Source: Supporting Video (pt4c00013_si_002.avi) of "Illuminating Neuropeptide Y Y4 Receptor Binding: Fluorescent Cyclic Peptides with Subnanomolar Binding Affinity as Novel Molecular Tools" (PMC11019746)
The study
The authors attach fluorescent dyes to small cyclic peptides that bind the human Y4 receptor, a G-protein-coupled receptor, and test them as probes in binding assays and microscopy.

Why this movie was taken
To try one probe, the Cy3B-labelled ligand 16, in single-molecule imaging. Living, adherent human SK-OV-3 ovarian cancer cells, made to express the Y4 receptor with a baculovirus, were given 0.1 nM ligand and imaged after 30 min at 37 °C. TIRF (561 nm excitation, about 100 nm depth) shows ligand fluorescence, in white, at the basal plasma membrane. Left: overview with a green box. Right: magnified region, apparently the boxed area, with coloured marks and lines from single-particle tracking software. Recorded at 30 Hz, shown at double speed; no clock. Scale bar lengths are not stated for the video.

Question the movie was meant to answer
Can individual ligand spots be followed over time at the cell membrane, and how do they move?

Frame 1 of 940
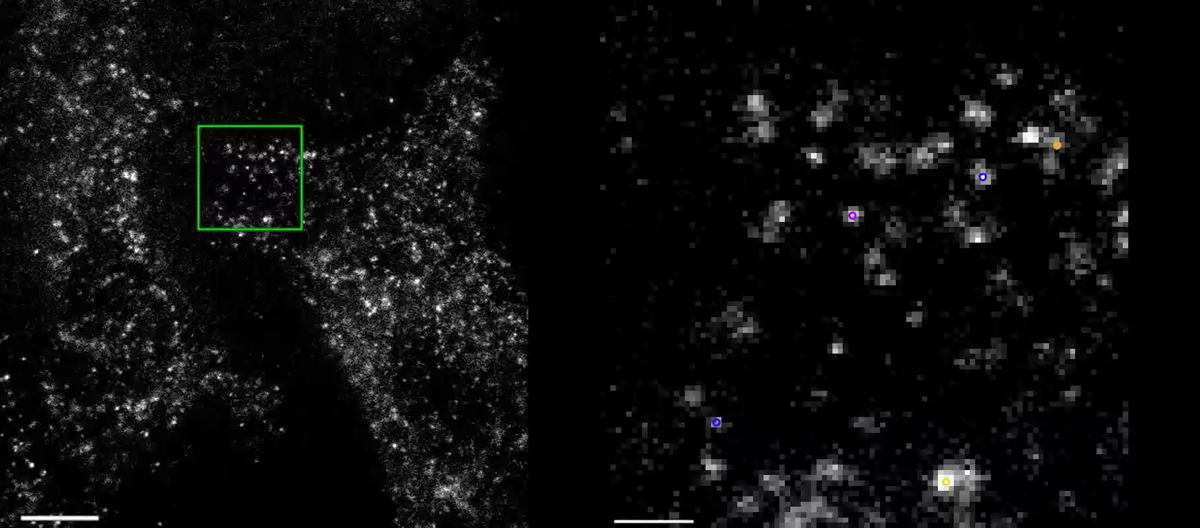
The Y4 receptor, a seven-helix protein in the plasma membrane, normally binds pancreatic polypeptide and signals through Gi proteins to lower cAMP. Here SK-OV-3 cells carry the human receptor, delivered by baculovirus, and the Cy3B-labelled cyclic peptide 16 stands in for the hormone. A bound peptide should report where its receptor is and drift with it through the fluid lipid bilayer, whereas free peptide diffuses too fast to form a sharp spot at 30 Hz. In other cells, GPCRs alternate between free diffusion and confinement by the actin cortex or clathrin-coated pits, and the tracking is about to test which kinds of motion occur here.

After 30 minutes with ligand, the cells already hold many ligand spots at or near their basal membranes: puncta fill the footprints of at least two cells, while the gap between them is nearly empty, so the peptide is mostly cell-associated rather than stuck to glass. That fits receptor binding but does not prove it without a blocked control. The boxed region holds sparser, separable spots, probably on a thin cell margin. Their unequal brightness suggests single ligands alongside clusters, or possibly endosomes within TIRF range. Only a few spots carry tracking marks, and one frame cannot yet show movement.

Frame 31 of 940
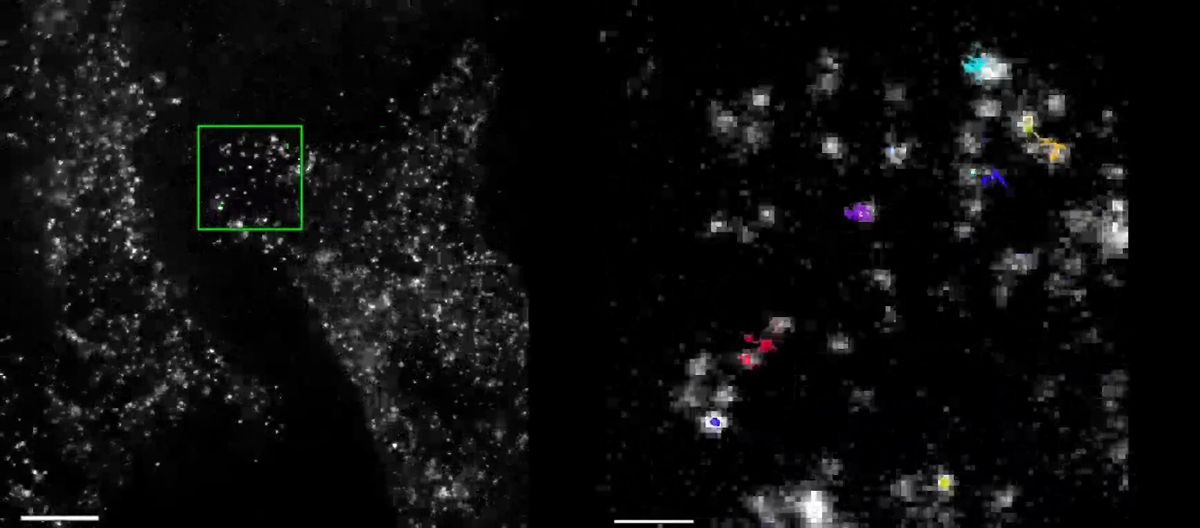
The ligand-bound complexes now show at least two kinds of motion in the membrane. Over this interval, about one second if every camera frame was kept, two tracked spots in the lower part of the magnified region stay within about a pixel, and a third near the centre jitters in place before shifting slightly. Others wander: their paths fold back on themselves, as expected for thermal diffusion of a receptor in the bilayer rather than motor-driven transport along a filament. Two paths, after hovering locally, step to a new position late in the interval. That could be escape from a small confined zone, but in this crowded patch the software may instead have linked two neighbouring spots.

The still spots are probably receptors held by coated pits or the actin cortex, though ligand stuck to the glass would look the same. Untracked spots rearrange while the cell outlines hold steady, so the motion belongs to molecules or small clusters, not to cell movement.

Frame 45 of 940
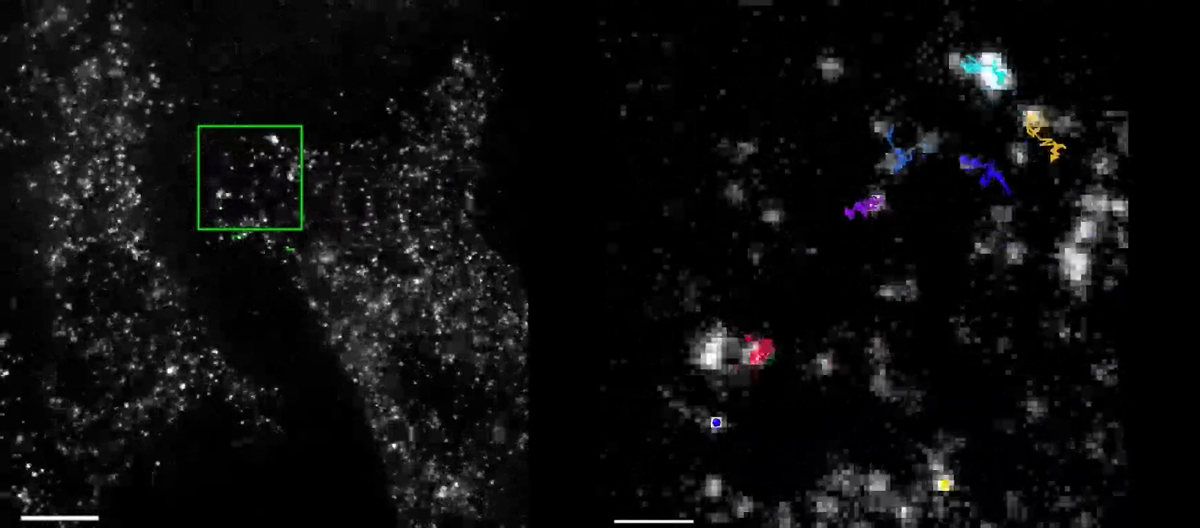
Ligand-bound complexes keep diffusing at the membrane, and they explore different amounts of it. Over this interval, about half a second if every camera frame was kept, the complex that stepped earlier in the upper right stays near its new position. This suits a move between two small confinement zones, though a swap with its neighbour remains possible. The complex at lower left retraces one small patch, while a central one creeps sideways by short, irregular steps. A newly followed spot hovers, then steps away late.

The uppermost tracked spot becomes brighter and broader by the end. Probably a second ligand-bound receptor has come within the optical resolution limit; this does not show dimerization.

The two fixed complexes hold their places. The lower-left one looks dimmer late, by roughly half, as bright neighbours that had crowded it rearrange, but a small centred spot remains. The contrast with those mobile neighbours suggests that something holds this ligand in place, on a trapped receptor or on the glass.

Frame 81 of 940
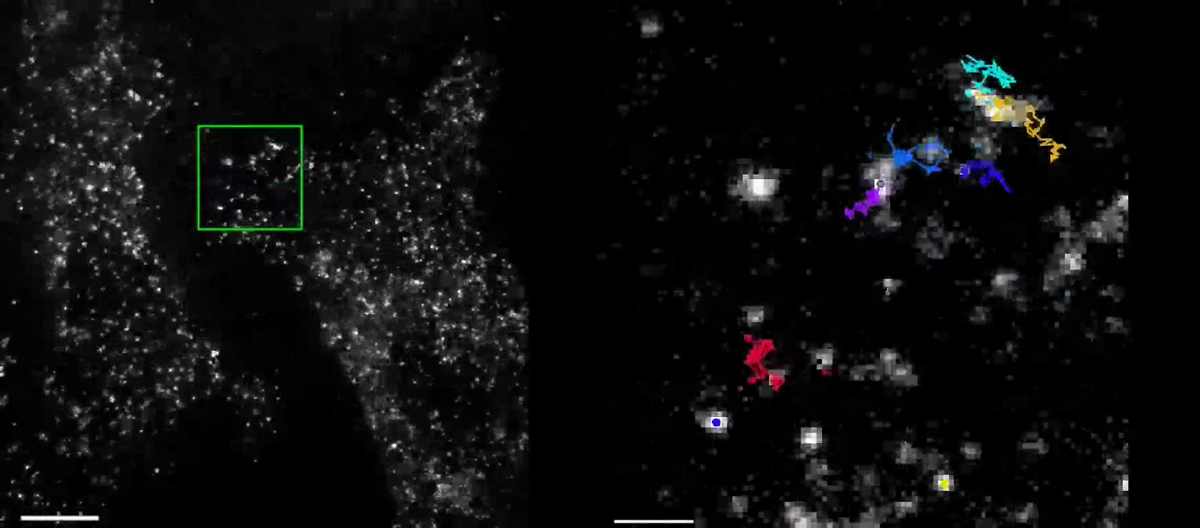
Thermal diffusion is now carrying ligand-bound complexes beyond the patches they had been exploring, over about 1.2 seconds if every camera frame was kept. The lower-left complex lingers in its small patch, dips out and returns, then steps beyond it late. This looks like loose, temporary confinement, perhaps by the cortical actin mesh, though ordinary random walks can produce similar pauses. The central complex also hovers at first, then moves sideways and curls back, with no sustained direction suggesting motor transport.

The brightening of the uppermost spot was brief: it dims within about 0.2 seconds, favouring a chance encounter over a stable pair. Its upper-right neighbour then approaches until their fluorescence overlaps, so which complex belongs to which path becomes uncertain.

The lower-left fixed complex recovers its brightness and stays centred on its site while mobile spots pass close by and move on. Passing neighbours therefore account for much of the changing light around it, and the complex itself remains held.

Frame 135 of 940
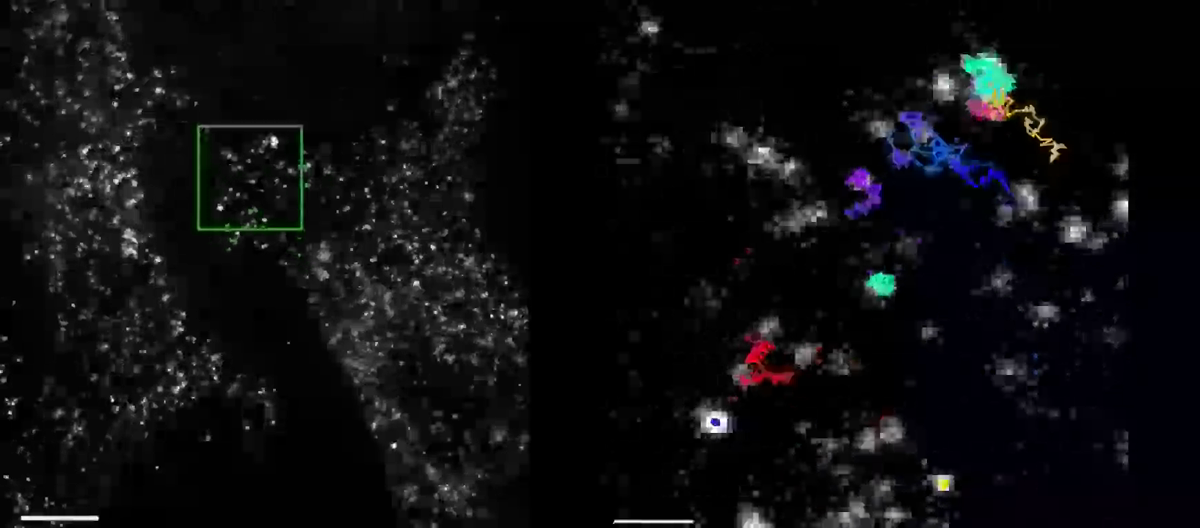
Some ligand-bound complexes now look confined while others roam, over about 1.8 seconds if every camera frame was kept. The uppermost complex keeps crossing the same small patch, so its path gets denser without spreading much. A newly followed central spot also hovers locally. Corrals in the cortical actin or passing contacts with coated pits could hold receptors this way, but these tracks cannot tell which.

The complex to the left of the crowded upper group instead swings out around a wide loop, while the lower-left complex steps sideways and then returns to its earlier patch. Both paths double back, consistent with diffusion in the bilayer. Another track starts where the two upper spots overlapped, so identities there stay uncertain.

Both fixed complexes keep their light throughout, and the lower-left one ends brighter. More than four seconds at one spot, while neighbours roam, fits a receptor held by a scaffold or coated pit, or ligand stuck to the glass.

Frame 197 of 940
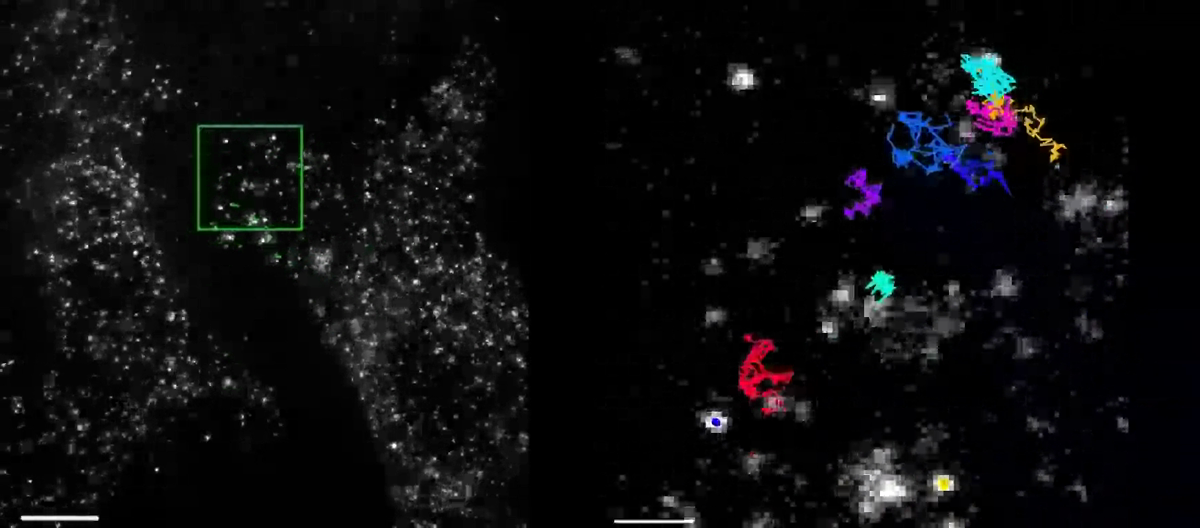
Several ligand-bound complexes drop out of tracking, while others keep exploring small membrane patches, over about two seconds if every camera frame was kept. The wide-looping path and its crescent-shaped neighbour stop growing early, and their ends later show little steady fluorescence. Cy3B may have bleached, the peptide may have dissociated, or the complex may have moved too far between frames to be linked; these tracks cannot separate those causes.

The central confined complex probes slightly outward before its track also stops. The uppermost one keeps recrossing its patch, and the track begun at the earlier overlap fills a compact zone just beside it. Adjacent cortical corrals could produce this, though crowding may mix identities. The lower-left complex creeps past its old limit and then sideways, so its confinement there is leaky.

Both fixed complexes remain lit and centred on their sites, now for more than six seconds. Such steadiness, while other tracks end, points to firmly held ligand, on receptor or glass.

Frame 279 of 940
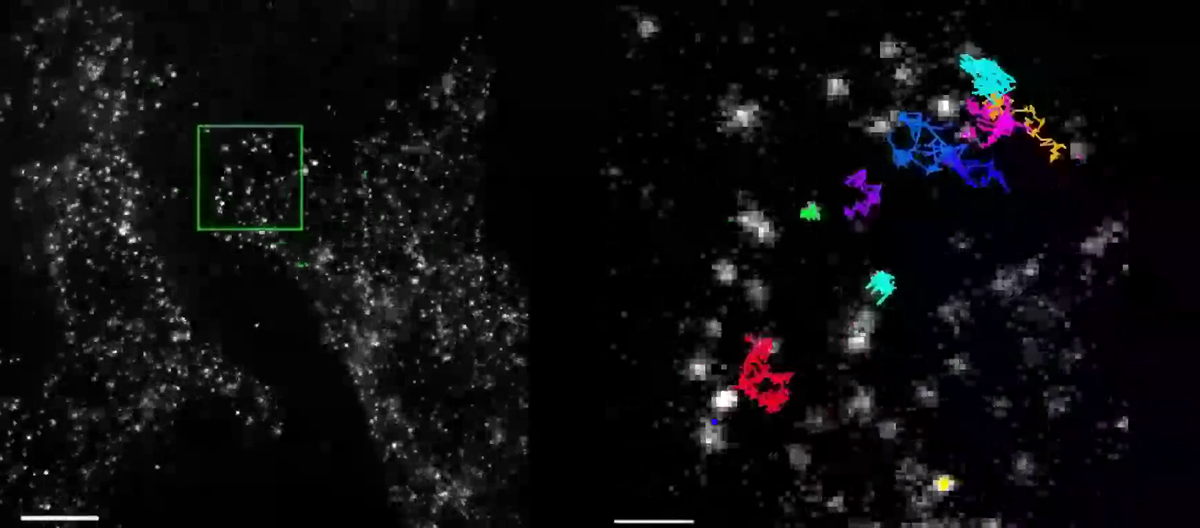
The lower-left mobile complex shows how reversible its confinement is: over about 2.7 seconds, if every camera frame was kept, it fills a small patch at the lower end of its path, then turns back and ends among fluorescence near its old upper territory. Such pausing and return fits diffusion through leaky membrane compartments, perhaps bounded by cortical actin, and argues against directed transport.

The complex followed since the upper overlap escapes its compact zone late, spreading toward the earlier wide loop, so that zone is leaky too. A newly followed complex near the centre instead stays within a tiny patch. The uppermost path gains little, and its fluorescence is weak later, probably through bleaching, unbinding or movement away.

The lower-left fixed complex, lit for about nine seconds, goes dark within about 0.3 seconds at the end; the dot left there is only its drawn track. Bleaching or a dark state of the dye, unbinding, or departure from the thin illuminated layer in an endocytic vesicle could each switch it off in place.

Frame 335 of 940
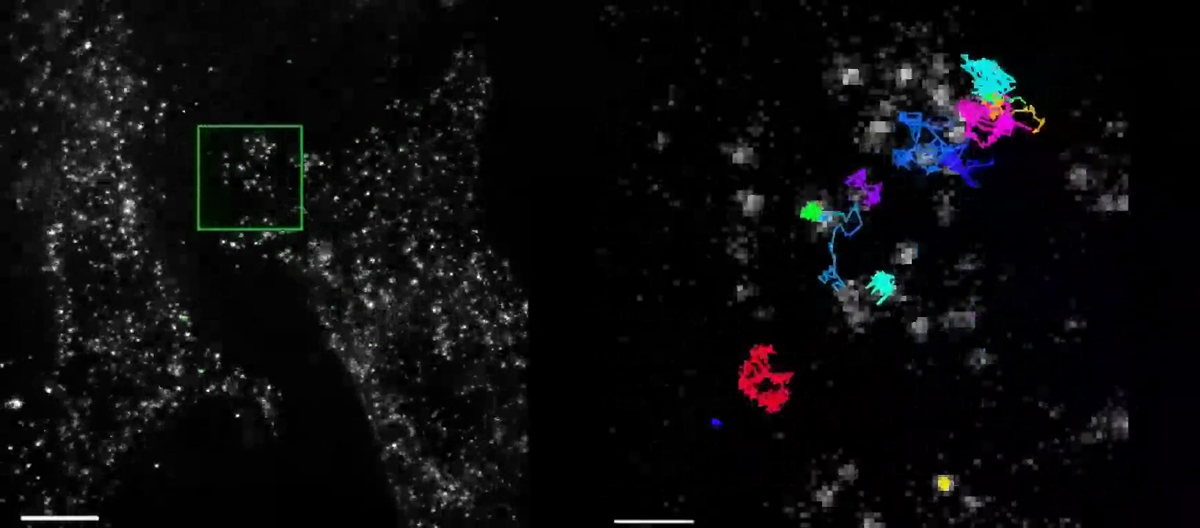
A newly followed ligand-bound complex switches from local to wider motion, over about 1.9 seconds if every camera frame was kept. It first hovers beside the central confined patch, then travels up toward the older central track within about 0.3 seconds, loops, and turns toward the small central patch. One nearly straight stretch followed by a turn does not require a motor: a receptor escaping a temporary actin corral and diffusing freely could do this. Another spot already lay near the older track before the run, so a mistaken link is possible, although the path crosses the gap in several small steps.

Most earlier paths barely grow, so they now mainly record past motion.

The lower-left fixed site stays dark for about a second, then lights up again exactly in place for about 0.7 seconds, with one brief dark gap, before vanishing. Appearing and disappearing without travel favours a blinking dye on a complex that never left, or a new ligand binding at the same spot, over a passing neighbour.

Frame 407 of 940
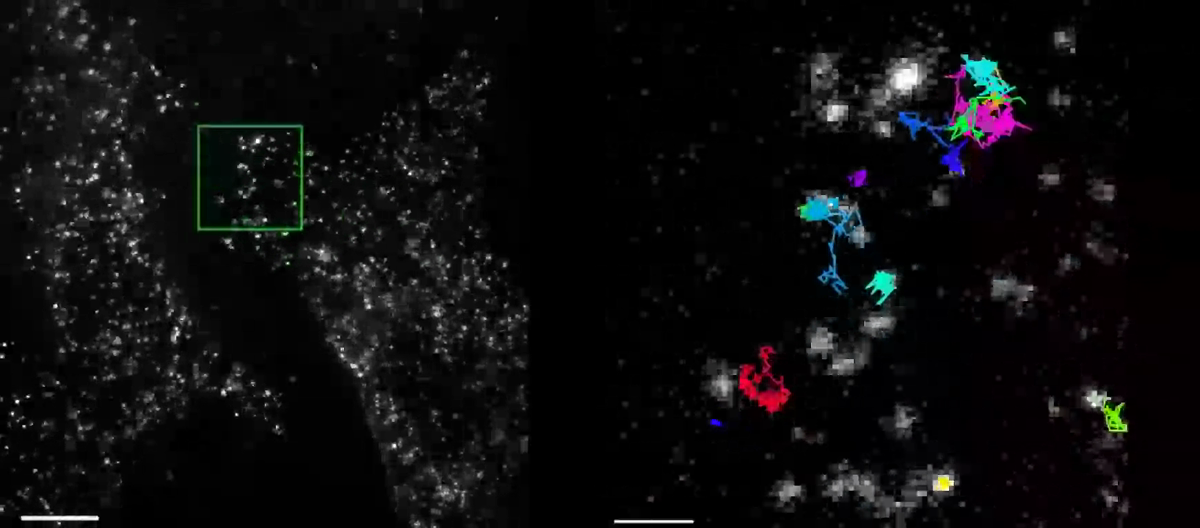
The complex that had just crossed to the central patch now becomes confined there, over about 2.4 seconds if every camera frame was kept. It enters within roughly the first half-second, then recrosses a small area overlapping the patch where an earlier complex hovered, with fluorescence staying at or beside it. Two tracks settling in one place suggest that the membrane site itself, perhaps an actin corral or coated pit, can slow receptors. The paths overlap on entry, however, so the software may have exchanged two complexes.

In the crowded upper group, the compact path sends a narrow run upward beside the uppermost patch, then largely stops growing. A newly followed complex crosses that compact zone within about half a second, hovers at its lower-left edge, and later spreads toward the old wide loop, again suggesting leaky confinement. Another new complex, near the right margin, explores only a small zone.

Older paths shrink because the display drops their earliest segments, so this shortening says nothing about receptor loss.

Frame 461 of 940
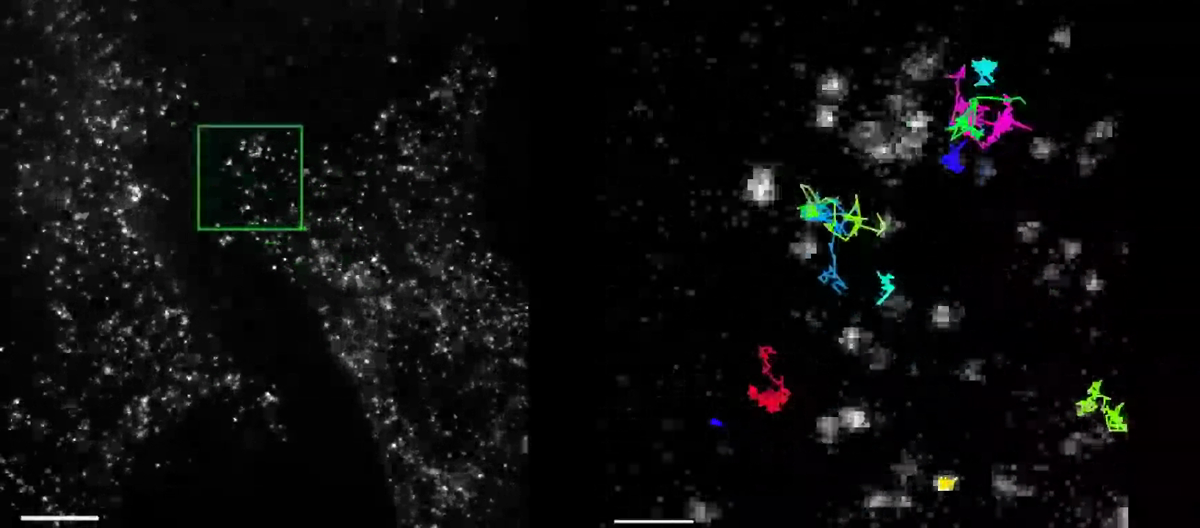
A newly followed ligand-bound complex reaches the central membrane site where two earlier tracks had settled, over about 1.8 seconds if every camera frame was kept. It starts just beside that site, wanders back and forth across the older track for most of the interval, then enters the small patch late, pokes out its far side and returns. A third path converging there modestly supports a local feature that slows receptors, such as an actin corral or coated pit. However, bright fluorescence overlapped the paths midway, so exchanged identities could mimic such repeated visits. By the end only faint fluorescence lies on the patch, though the path there is still filling in, so a dim complex may be staying.

Near the right margin, tracked motion now covers a second small zone touching the first. This could be a hop between leaky compartments, but its first mark there appears detached, so a second complex is equally plausible.

The lower-right fixed complex dims to roughly half late but stays lit in place, so it remains held.

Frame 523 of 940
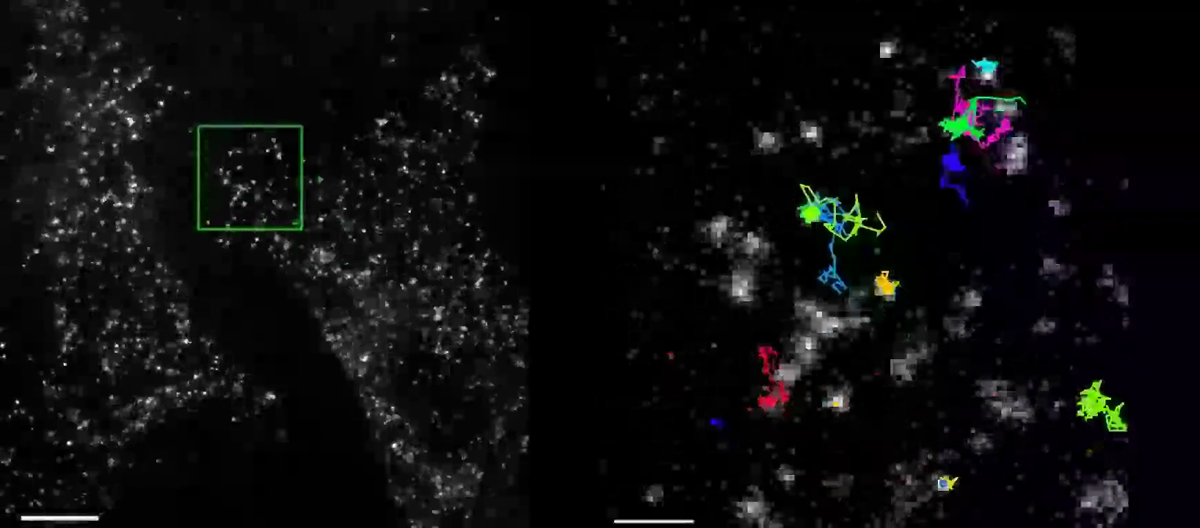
A newly followed ligand-bound complex becomes confined at the small membrane site right of the central tracks, where an earlier complex had hovered until its track ended, over about two seconds if every camera frame was kept. Its fluorescence stays at or close to the patch while the path fills in without spreading. The site was dark just before, and nearly ten seconds separate the two tracks, so a second ligand-bound receptor caught by the same coated pit or actin corral is likelier than a resumed track. At the central site too, the path keeps filling without spreading, under only faint fluorescence.

In the upper group, the lowest complex leaves its compact patch early, makes a short downward excursion, then stops being extended. Its neighbour recrosses the left part of its range, and the right-margin path thickens, both consistent with leaky confinement.

The lower-right fixed complex, lit for about 17 seconds, blinks off for about 0.1 seconds late in the interval and returns in place under a new track. Dye blinking explains so short a gap best.

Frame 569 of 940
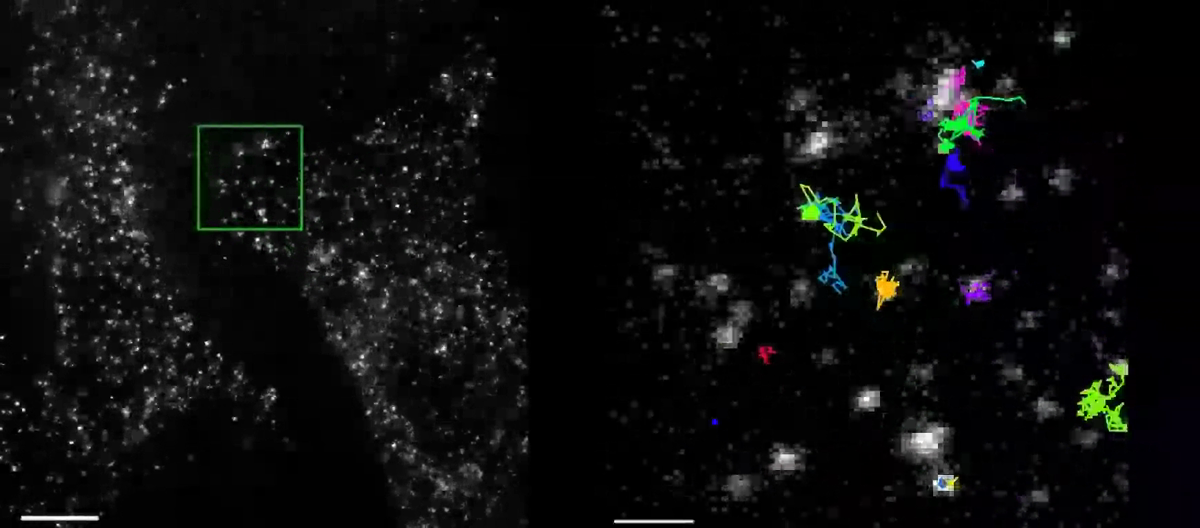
A newly followed ligand-bound complex stays confined to a small membrane zone right of the central tracks, over about 1.5 seconds if every camera frame was kept. Its path fills in while fluorescence stays on or beside it. The neighbouring confined complex makes one short downward excursion and its fluorescence returns to the patch, so the barrier or tether there seems leaky. By the end little light remains in that patch, through bleaching, unbinding or escape.

In the upper group, the compact path extends down to the edge of an older track's territory within about half a second, then fills a small spot there. The right-margin complex lingers only briefly, then spreads upward in steps from about 0.3 seconds on. Such pauses and short escapes suit a receptor moving between cortical actin corrals, although random diffusion alone can produce them.

A bright, broad spot over the upper group at the end probably contains several complexes too close to resolve, so the new track beginning beside it has an uncertain identity.

